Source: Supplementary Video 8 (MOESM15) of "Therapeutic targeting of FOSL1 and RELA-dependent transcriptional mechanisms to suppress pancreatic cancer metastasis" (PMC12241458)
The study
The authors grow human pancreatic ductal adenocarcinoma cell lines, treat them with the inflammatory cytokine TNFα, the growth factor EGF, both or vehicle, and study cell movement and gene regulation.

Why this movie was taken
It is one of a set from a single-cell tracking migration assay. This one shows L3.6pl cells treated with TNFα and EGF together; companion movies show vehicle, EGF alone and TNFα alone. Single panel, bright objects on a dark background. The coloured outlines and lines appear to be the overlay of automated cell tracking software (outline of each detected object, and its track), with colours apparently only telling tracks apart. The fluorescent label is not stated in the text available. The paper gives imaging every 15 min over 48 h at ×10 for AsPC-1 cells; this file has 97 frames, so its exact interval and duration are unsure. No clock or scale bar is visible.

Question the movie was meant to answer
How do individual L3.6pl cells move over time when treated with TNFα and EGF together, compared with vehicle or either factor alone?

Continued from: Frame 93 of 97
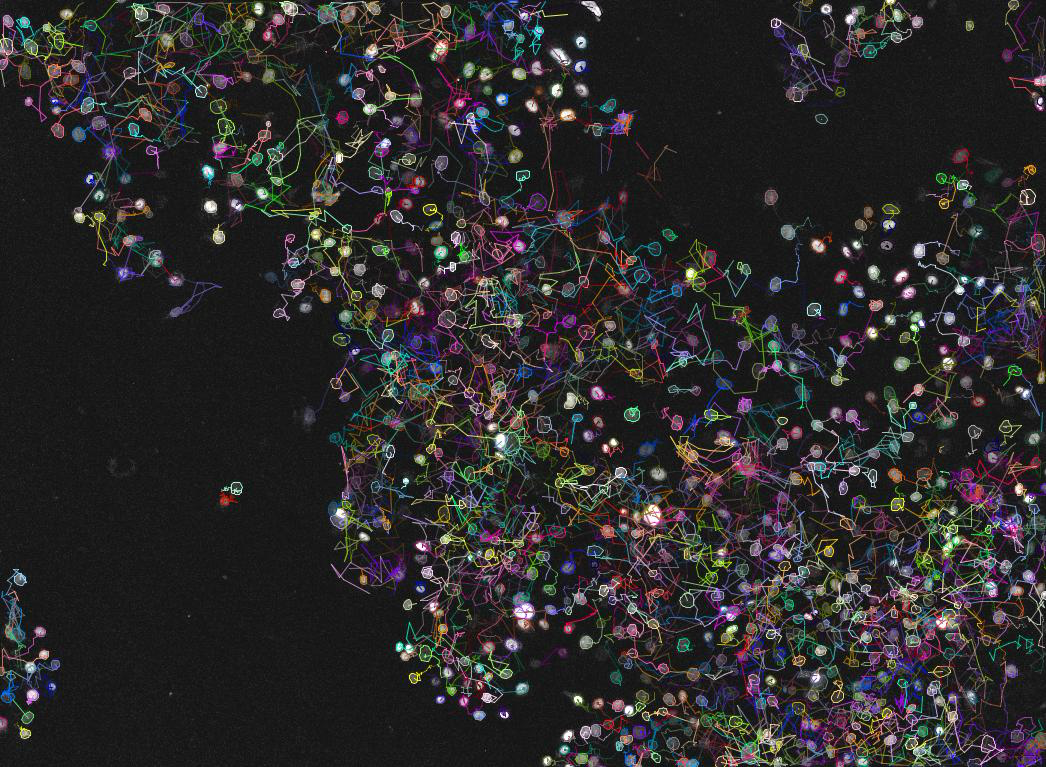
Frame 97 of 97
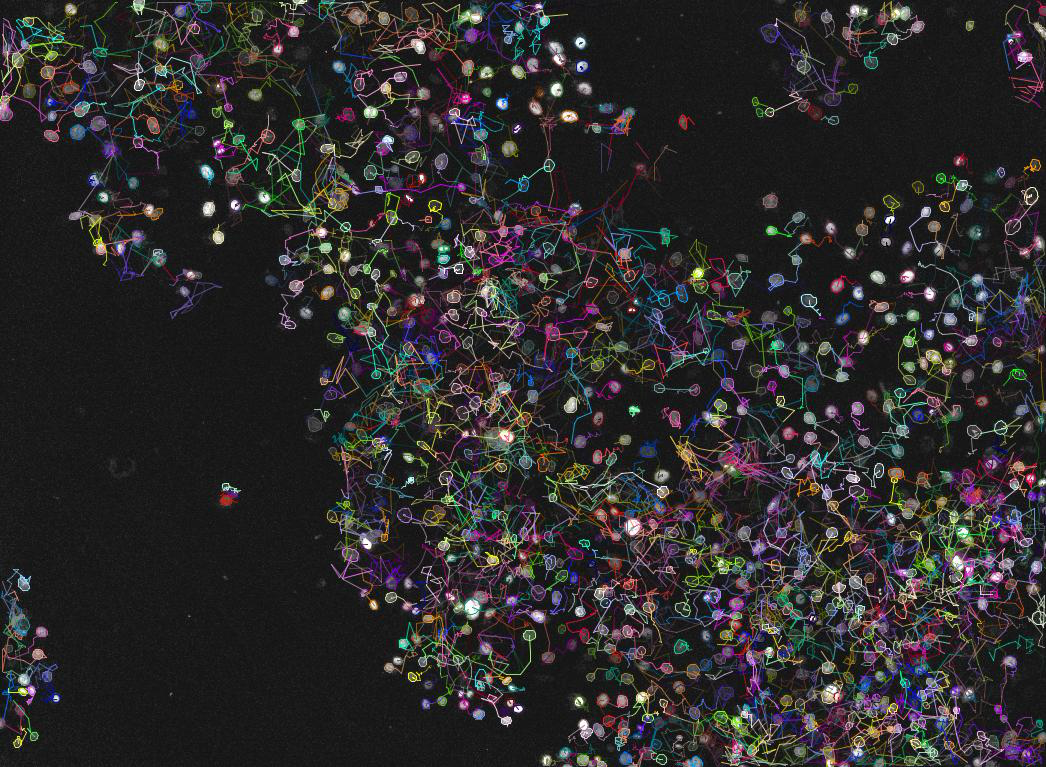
L3.6pl cells are still dividing as the movie ends, and some individual births can be followed in the sparser part of the central mass. One nucleus becomes clumped, splits into two small bright bodies by the next frame, then gives two dimmer, rounder nuclei side by side, as expected of anaphase and chromatin decondensation. Another compact bright pair separates just below it. Such brief brightening contrasts with the large bright object at the mass's lower tip, about one and a half times as wide as a nucleus, which stays bright while sliding about five nuclear diameters past crowded neighbours in the last three intervals, favouring a loosely attached rounded or dying cell over mitosis.

The dim nucleus outside the left flank is now outlined but has barely moved, and the isolated pair stays put. The top-right colony spreads its lower margin slightly. Overall, these cells filled space through division, local turning movement and colony fusion, with only rare short departures. The companion vehicle cells multiply at least as fast but pack into tight, rounded colonies, so the looser, more mobile arrangement, rather than the division, is what goes with TNFα plus EGF.

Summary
L3.6pl cells fill space by coupling division to short, frequently turning movements, while drawing slightly apart from neighbours rather than dispersing. They began as sparse singles, pairs and small groups (frame 1). By frame 13 most paths coiled close to their origins and divisions were visible; by frame 25 small colonies were growing. Steps then lengthened. Neighbouring colonies bridged by frames 37–49, edge cells moved outward around frame 61, and by frames 70–97 the masses formed a connected network, with scattered individuals filling the strip before the right-hand colonies. A few cells stepped away, but none kept going far.

EGF is known to promote protrusion and division, and TNFα to alter adhesion and inflammatory genes; neither pathway is visible here. Detected nuclei rise about four- to fivefold. If frames are 15 min apart, this takes 24 h, which is implausibly fast, and the companion vehicle field rises about sixfold. The AsPC-1 vehicle movie, whose line the paper imaged for 48 h, also has 97 frames, so about 30 min and 48 h is likelier, although newly detected dim nuclei and cells entering the field also add.

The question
Largely answered, from one field per condition. From frame 25, well-separated nuclei move about 0.4 nuclear diameters per frame (median), nearly three times the vehicle cells and roughly 1.5 to 2 times either factor alone, if all movies share one scale and interval. The difference remains where vehicle nuclei are as numerous. Successive steps show little shared direction in any condition, so the gain is in step size more than persistence. Spacing differs too: nearest nuclei move apart, from about 15 to 19 pixels, whereas vehicle colonies tighten to 12, EGF alone stays near 14 and TNFα alone reaches about 22. Loosening therefore goes with TNFα, and the largest steps with both factors. Growth is not faster than in vehicle.

Behaviour remains uneven: some cells barely move throughout. The straightest, fastest paths (frames 37 and 61) probably belong to drifting, loosely attached objects; similar paths occur in all three companion L3.6pl movies. This field starts about twice as dense, crowded late tracks are unreliable, and replicates are needed.

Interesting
First, bright nuclei take shorter steps than dim ones under the same treatment, a difference absent or reversed in vehicle. The bright colony at right nevertheless loosens, its nuclei going from about one to more than two diameters apart by frame 78. Bright cells could have stable adhesive or signalling states, or simply be less flattened. The difference is moderately sure, its cause is not. Staining for E-cadherin, vimentin and active ERK after tracking, with lineage barcodes, would test it.

Second, a far-left lone cell becomes a pair, then neither moves away nor visibly multiplies, and a lone nucleus near the upper right stays single and still from frame 1 to 97. They may be quiescent, senescent or dependent on neighbours. I am fairly sure of the behaviour, from very few cells. A cell-cycle reporter and varied seeding density would help.

Third, large bright objects, about one and a half times as wide as a nucleus, persist from about frame 66 to the end, far longer than the divisions, which pass in one to three frames. They may be rounded dying cells, arrested mitoses or clumps; identity is uncertain. Live caspase and membrane-integrity dyes, phospho-histone H3 and z-stacks would separate these.

